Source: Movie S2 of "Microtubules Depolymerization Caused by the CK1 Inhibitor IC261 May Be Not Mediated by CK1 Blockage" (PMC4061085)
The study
The authors re-examine what IC261, a small molecule widely used to inhibit the kinases CK1 delta and epsilon, does to cultured mammalian cells, using live fluorescence microscopy, immunofluorescence and flow cytometry.

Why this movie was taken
It follows tubulin in living interphase (non-dividing) CV-1 cells, a monkey kidney line stably expressing EYFP-tubulin, kept in a flow-through chamber so that drugs could be added during filming. The only marker is EYFP-tubulin; the greyscale appears inverted, so darker should mean more fluorescence. There are three panels side by side: left, DMSO solvent control (1:1000, 0.1%); middle, 50 µM IC261; right, 10 µM taxol (a microtubule-stabilising drug) followed by 10 µM taxol plus 50 µM IC261. The printed clock runs from -29 to 30 min over 60 frames, about 1 min per frame. DMSO or IC261 is added at 0 min; the right panel has taxol for about 30 min beforehand. Labels at upper left give time and treatment. No scale bar is given.

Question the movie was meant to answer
Does IC261 affect the tubulin pattern in interphase cells, over what time, and does taxol pre-treatment make any difference?

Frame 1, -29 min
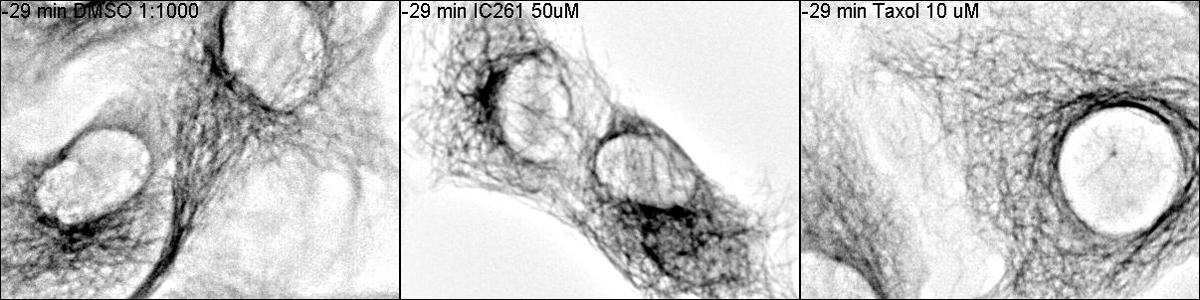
These CV-1 cells are in interphase, and their α/β-tubulin is largely assembled into microtubules, hollow polymers used as tracks for organelle transport and as scaffolding for cell shape. EYFP-tubulin labels both polymer and free subunits, so filaments stand out against a diffuse soluble pool. In most cultured fibroblast-like cells, microtubules grow from the centrosome and other sites, and their plus ends switch between growth and shrinkage within minutes or less. A drug that blocks assembly can therefore empty the array quickly, whereas taxol binds the polymer lattice and resists disassembly. The experiment asks whether IC261 disturbs this balance, and whether taxol-stabilised polymer is spared.

All three fields still hold extensive networks. Tubulin is excluded from intact nuclei, confirming interphase, and polymer is densest beside them, probably near the centrosomes. The cells awaiting IC261 send curved single filaments out to their margins, and some cross over or under the nuclei. The DMSO cells have a thick bundle running along a cell process. In the taxol field, microtubules wrap the round nucleus, and a few fine ones meet at a point over it, possibly a centrosome. IC261 is not yet present despite its label, and taxol exposure has only begun, so these are essentially baselines.

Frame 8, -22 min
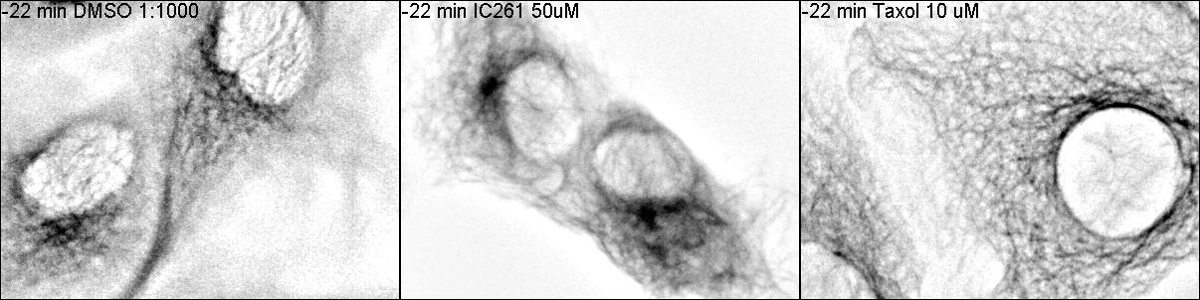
The microtubule arrays are holding steady in all three populations, as expected before DMSO or IC261 is added. In the DMSO cells, fine filaments have come into view across both nuclei while the surrounding network and the process bundle have softened. The cells awaiting IC261 lost sharp filaments everywhere at once around -24 min, then partly regained them. Both changes fit a shift in focal plane rather than depolymerisation, and they matter as a caution for judging later drug effects. The dense tubulin beside the nuclei persists throughout.

After about seven minutes of filmed taxol exposure, the treated cell keeps its perinuclear ring and a fine, extended network, with filaments curving along its far margin. Taxol is probably already binding the lattice and damping plus-end shrinkage, but images a minute apart cannot show that directly, and no clear new bundling has appeared. The point of convergence over its nucleus has faded, so its identity as a centrosome remains uncertain.

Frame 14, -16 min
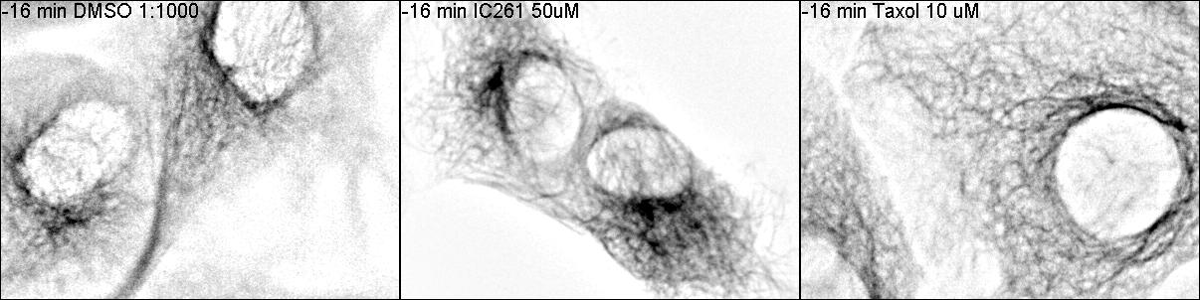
The untreated arrays keep remodelling while their overall organisation holds, which is the steady state against which IC261 must be judged. In the lower DMSO cell, the dense tubulin beside the nucleus changes shape from minute to minute, and around -18 min short filaments splay out from it. That strengthens the idea that it is a microtubule-organising region, probably around the centrosome, though shifting focus could contribute to the changes.

The cells awaiting IC261 recover crisp, curly filaments out to their margins between about -18 and -16 min. Because they sharpen throughout both cells after a hazy spell, refocusing is likelier than new assembly, and it shows that the polymer was there all along.

With about 13 minutes of filmed taxol exposure, the treated cell retains its meshwork without obvious bundling. Its perinuclear ring is thinning on the side facing the broad cytoplasm, by about a quarter relative to the mesh, while the thickest arc is unchanged. Polymer may be leaving that flank, or lying out of the focal plane. The convergence of fine filaments over the nucleus has been visible again since about -21 min, so its earlier fading was not a lasting loss.

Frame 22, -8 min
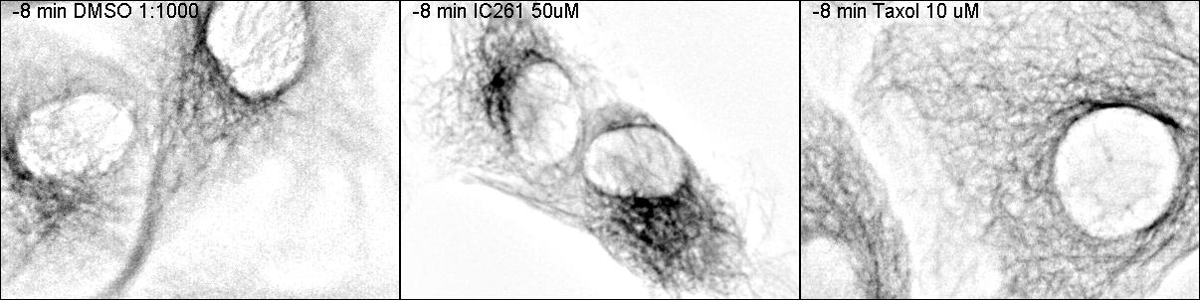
Before any IC261 arrives, microtubules are still rearranging locally within intact arrays. In the lower DMSO cell, the dense tubulin beside the nucleus resolves into a small radial focus around -13 to -11 min, with short filaments diverging from it, then blurs into a looser patch by -8 min. The radial form further supports a centrosomal organising region, though the blurring could be the focus leaving the focal plane. Between -15 and -8 min its nucleus turns by about 20°, with only a slight rounding of its outline. In other cells, dynein and kinesin linked to the nuclear envelope can turn nuclei along microtubules; that may apply here, but the movie reports no motor.

The cells awaiting IC261 keep dense perinuclear polymer and curly peripheral filaments, with only modest reshaping of the meshwork.

After about 21 minutes of filmed taxol exposure, the fine network persists without obvious bundling. The perinuclear ring goes on thinning except along its thickest arc, so it is becoming lopsided. The original convergence over the nucleus weakens as a second, near the nuclear edge, comes into view from about -9 min. The neighbouring cell's margin becomes more rounded, so stabilised polymer has not frozen cell shape.

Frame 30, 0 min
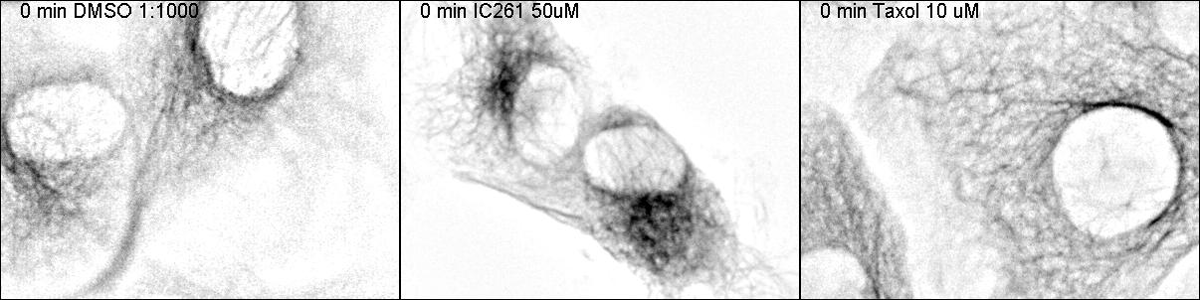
The taxol-treated cell's perinuclear polymer is now concentrated along one side of its nucleus, mainly because the rest of the ring has thinned. Against the surrounding mesh that arc is about as strong as at -29 min, whereas the opposite flank has lost roughly two fifths of its contrast. Taxol is known to promote lateral bundling in other cells, but here the mesh is only marginally coarser, so about 29 minutes of drug give no firm sign of bundling. The ring thinned before IC261 arrived, which matters for judging any later loss. The second convergence of fine filaments over the nucleus is now the clearer of the two, perhaps because the focal plane has moved.

The other two populations reach the moment of drug addition with their arrays intact. In the lower DMSO cell, the loose patch beside the nucleus gives way to a short oblique strand as the nucleus drifts and turns a further 10° or so, in keeping with ongoing remodelling. The cells receiving IC261 keep dense perinuclear polymer and filaments over their nuclei. Their peripheral mesh has softened and the lower cell's dense patch looks more compact, but this began before 0 min, so IC261 cannot explain it.

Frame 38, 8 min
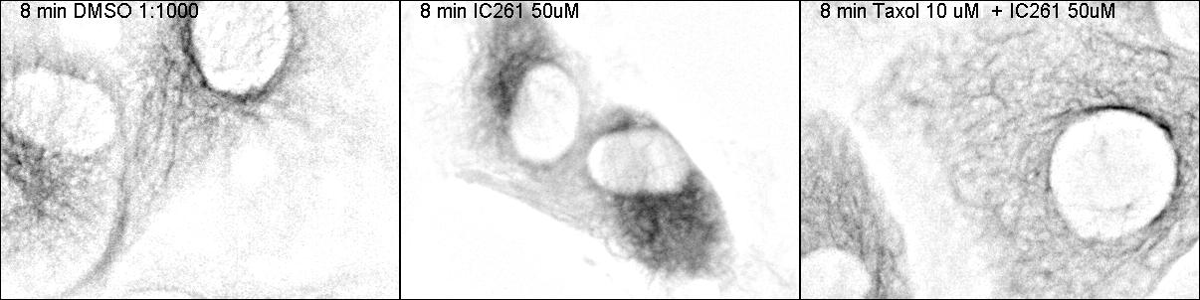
IC261 is now dismantling the microtubule array, and quickly. To about 3 min the cells still hold curly peripheral filaments, fine ones over their nuclei and strands along the lower margin. All of these lose most of their contrast together between 3 and 5 min, and by 8 min the coarse meshwork beside the lower nucleus has softened into a haze. The cells' summed EYFP-tubulin falls only about a tenth from 2 to 8 min, little more than the fading already under way, so polymer has probably dispersed into soluble subunits. The nuclear outlines stay crisp, which argues against defocus, though recovery still needs ruling out. Stragglers remain: thin strands along the lower margin, a few over the lower nucleus and some at the upper cell's far edge. In other work IC261 binds tubulin at the colchicine site (PMC7916759); the speed fits that, but cannot exclude kinase inhibition.

The taxol-treated cell keeps its wavy network through the same exposure, so stabilised lattice probably resists. Its perinuclear arc persists and is only slightly weaker.

DMSO cells retain filaments, with the process bundle resolving into separate strands. The lower DMSO nucleus keeps turning, now tilting the opposite way from the start.

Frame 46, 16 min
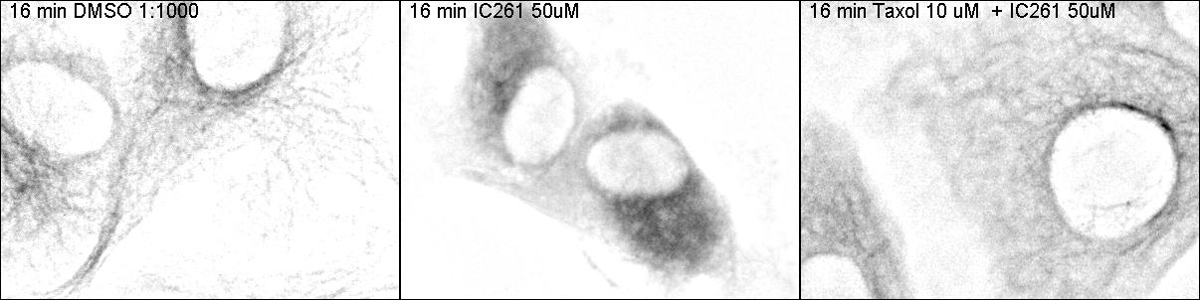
IC261's effect has persisted and deepened: between 8 and 16 min the last strands along the cells' lower margin and the few over the lower nucleus thin out, most being gone by about 14 min. Most of the loss had happened by 8 min, so this is a slower clearing of a residual, perhaps more stable, microtubule population. A short dense streak stays at the pointed corner of the lower margin, which could be a surviving bundle or a fold of the cell edge. The lasting absence elsewhere weakens the case for a passing focus shift. Tubulin is still dense beside the nuclei, but it is smooth to mottled rather than filamentous, so it is probably largely soluble subunits in the thicker cytoplasm there.

DMSO cells keep an intact array, so solvent is not the cause. Around 9 to 11 min their haze clears and single wavy filaments appear in the thin periphery while those over the nuclei fade. That pairing fits a focal plane moving toward the cell base, rather than new assembly.

Taxol-treated cells retain their network through 15 min. Their perinuclear arc thins relative to the mesh, down about a quarter to a third since 0 min, so protection may be incomplete there. The mesh softens only at 16 min, too briefly to call disassembly.

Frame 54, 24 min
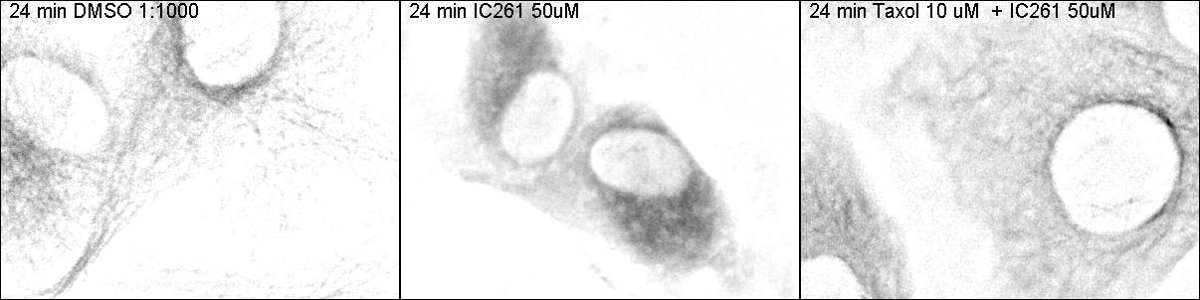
The IC261-treated cells have settled into a largely microtubule-free state. From 16 to 24 min no filaments regrow at their margins or over their nuclei, so the drug is holding assembly down and the loss is more than a brief shock. Their tubulin remains as a smooth to mottled cytoplasmic pool, densest where the cell is probably thickest. Small pale patches in it shift from minute to minute and are probably organelles or vesicles that exclude soluble subunits. A few short polymers could still hide there, and the streak at the marginal corner persists. Both nuclei still exclude tubulin, so their envelopes appear intact. The upper nucleus, already turning slowly before the drug, has turned about another 15° since 8 min, so visible microtubules are not needed for this motion; actin is a likely alternative. The cells stay spread with only small changes at their edges.

Taxol-treated cells still hold their wavy meshwork after 24 min of IC261. The mesh stayed soft from 16 to 20 min and sharpened again at 21 min. Throughout the soft spell the convergence near the nuclear edge stayed sharp, so the focal plane had moved and the polymer was not lost. The perinuclear arc continues to weaken. DMSO cells keep an intact radial network, and the lower nucleus goes on turning.

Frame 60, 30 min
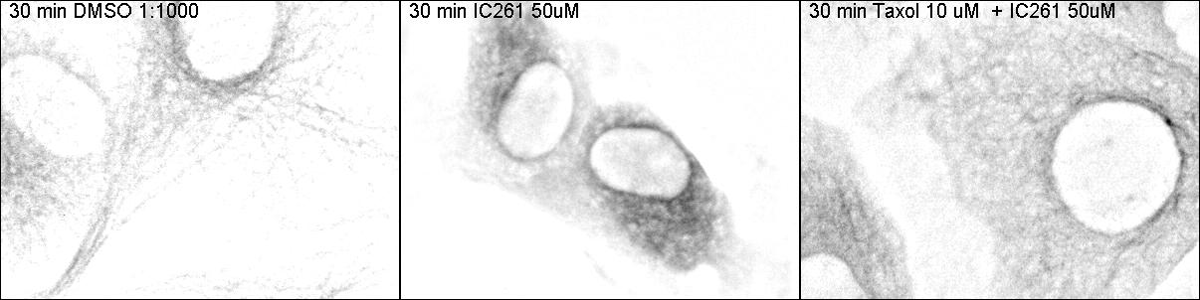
The IC261-treated cells stay essentially free of visible microtubules to the end, with no regrowth after half an hour of drug. From 25 min their nuclear rims and the small pale, probably vesicular, gaps in the tubulin pool sharpen, yet no filament network emerges, only a few short dark specks beside the upper nucleus. Defocus therefore cannot explain the loss. The cells remain spread with tubulin-excluding nuclei, so other structures, probably actin and adhesions, are holding their shape.

Taxol-treated cells keep their wavy meshwork, soft at 25 min, crisp at 26 to 29 min and softer in the last frame, as in earlier passing dips. The original convergence over the nucleus reappears from 26 min, so those filaments outlasted the drug. The perinuclear arc has lost roughly two fifths of its strength relative to the mesh since 0 min, so protection is strong but may be incomplete, though focus could contribute. Stabilising the lattice against subunit loss is the simplest reading. That fits direct action of IC261 on tubulin, but taxol could also mask a kinase-dependent destabilisation, so the movie alone cannot separate them.

DMSO cells retain their radial network and process bundle. Their whole signal goes on fading, as it has since the first frames, most simply by bleaching, so the thinning of filaments over the lower nucleus is not evidence of disassembly.

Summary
Interphase CV-1 cells continually exchange tubulin between microtubules and a soluble pool. EYFP-tubulin reports both, as filaments over a diffuse background. From -29 to 0 min, all three populations kept extensive arrays. They remodelled locally, and passing haziness was mostly reversible and probably due to focus. Signal faded steadily in every panel, most in DMSO, so filament pattern is a safer guide than darkness.

After IC261 was added, filaments at the periphery, over the nuclei and along the lower margin survived to about 3 min and lost most of their contrast together by 5 min. Stragglers had largely gone by about 14 min. Summed tubulin signal fell little during the loss, so polymer probably became soluble subunits. No regrowth followed to 30 min, although nuclear outlines and pale cytoplasmic gaps sharpened. The cells stayed spread.

DMSO cells kept filaments and a process bundle throughout, and one nucleus turned by roughly 80° from -15 to 30 min. The taxol-treated cell kept its wavy mesh, with soft spells at 16 to 20, 25 and 30 min. Its perinuclear ring thinned on one side before IC261, and the remaining arc weakened afterwards. No clear bundling developed.

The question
IC261 at 50 µM changes the tubulin pattern from filamentous to diffuse, mostly between 3 and 8 min, and the change lasts while the drug is present. Compare the IC261 cells at 0, 8, 16 and 30 min; DMSO cells still show filaments at 16 and 30 min. Taxol pre-treatment makes a clear difference: filaments persist with IC261, crisply at 26 to 29 min. Protection may be incomplete, because the perinuclear arc lost roughly two fifths of its strength relative to the mesh; without a taxol-only field, slow taxol effects, focus and IC261 cannot be separated.

The movie answers the visible effect and timing clearly for these few cells, and taxol's protection fairly clearly. It does not show whether IC261 acts on tubulin directly or through CK1. A crystal structure places IC261 in tubulin's colchicine site (PMC7916759), which favours direct action.

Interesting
1. A minority of filaments outlasted the main loss: strands along the lower margin and a few over the lower nucleus, clearing between about 8 and 14 min. They may be older, modified or bundled microtubules. Confidence is moderate, because overlapping filaments would also disappear later. Fixing cells at 2, 5, 8 and 16 min and staining for acetylated and detyrosinated tubulin would test this.

2. Tubulin stayed excluded from the nuclei after the array was lost, and the remaining pool stayed concentrated beside them. Exclusion is clear. A GFP-tagged heterodimer is too large to enter passively, and CRM1 exports tubulin that does get in (PMC6451007), so size alone may suffice over 30 min. The concentration could reflect cell thickness or retention. Blocking CRM1, a co-expressed inert cytoplasmic marker and FRAP would help separate these.

3. The cells did not visibly contract during about 25 min with few microtubules, and the upper nucleus went on turning slowly, by about 15°. In a breast cancer line, depolymerisation releases GEF-H1, activates RhoA and rounds many cells within 30 min (PMC7399486), so here the response may be weak, balanced by adhesion, or suppressed by IC261. Confidence is low with two cells. Traction-force microscopy comparing IC261 with nocodazole, plus a RhoA sensor and actin inhibition, could tell.

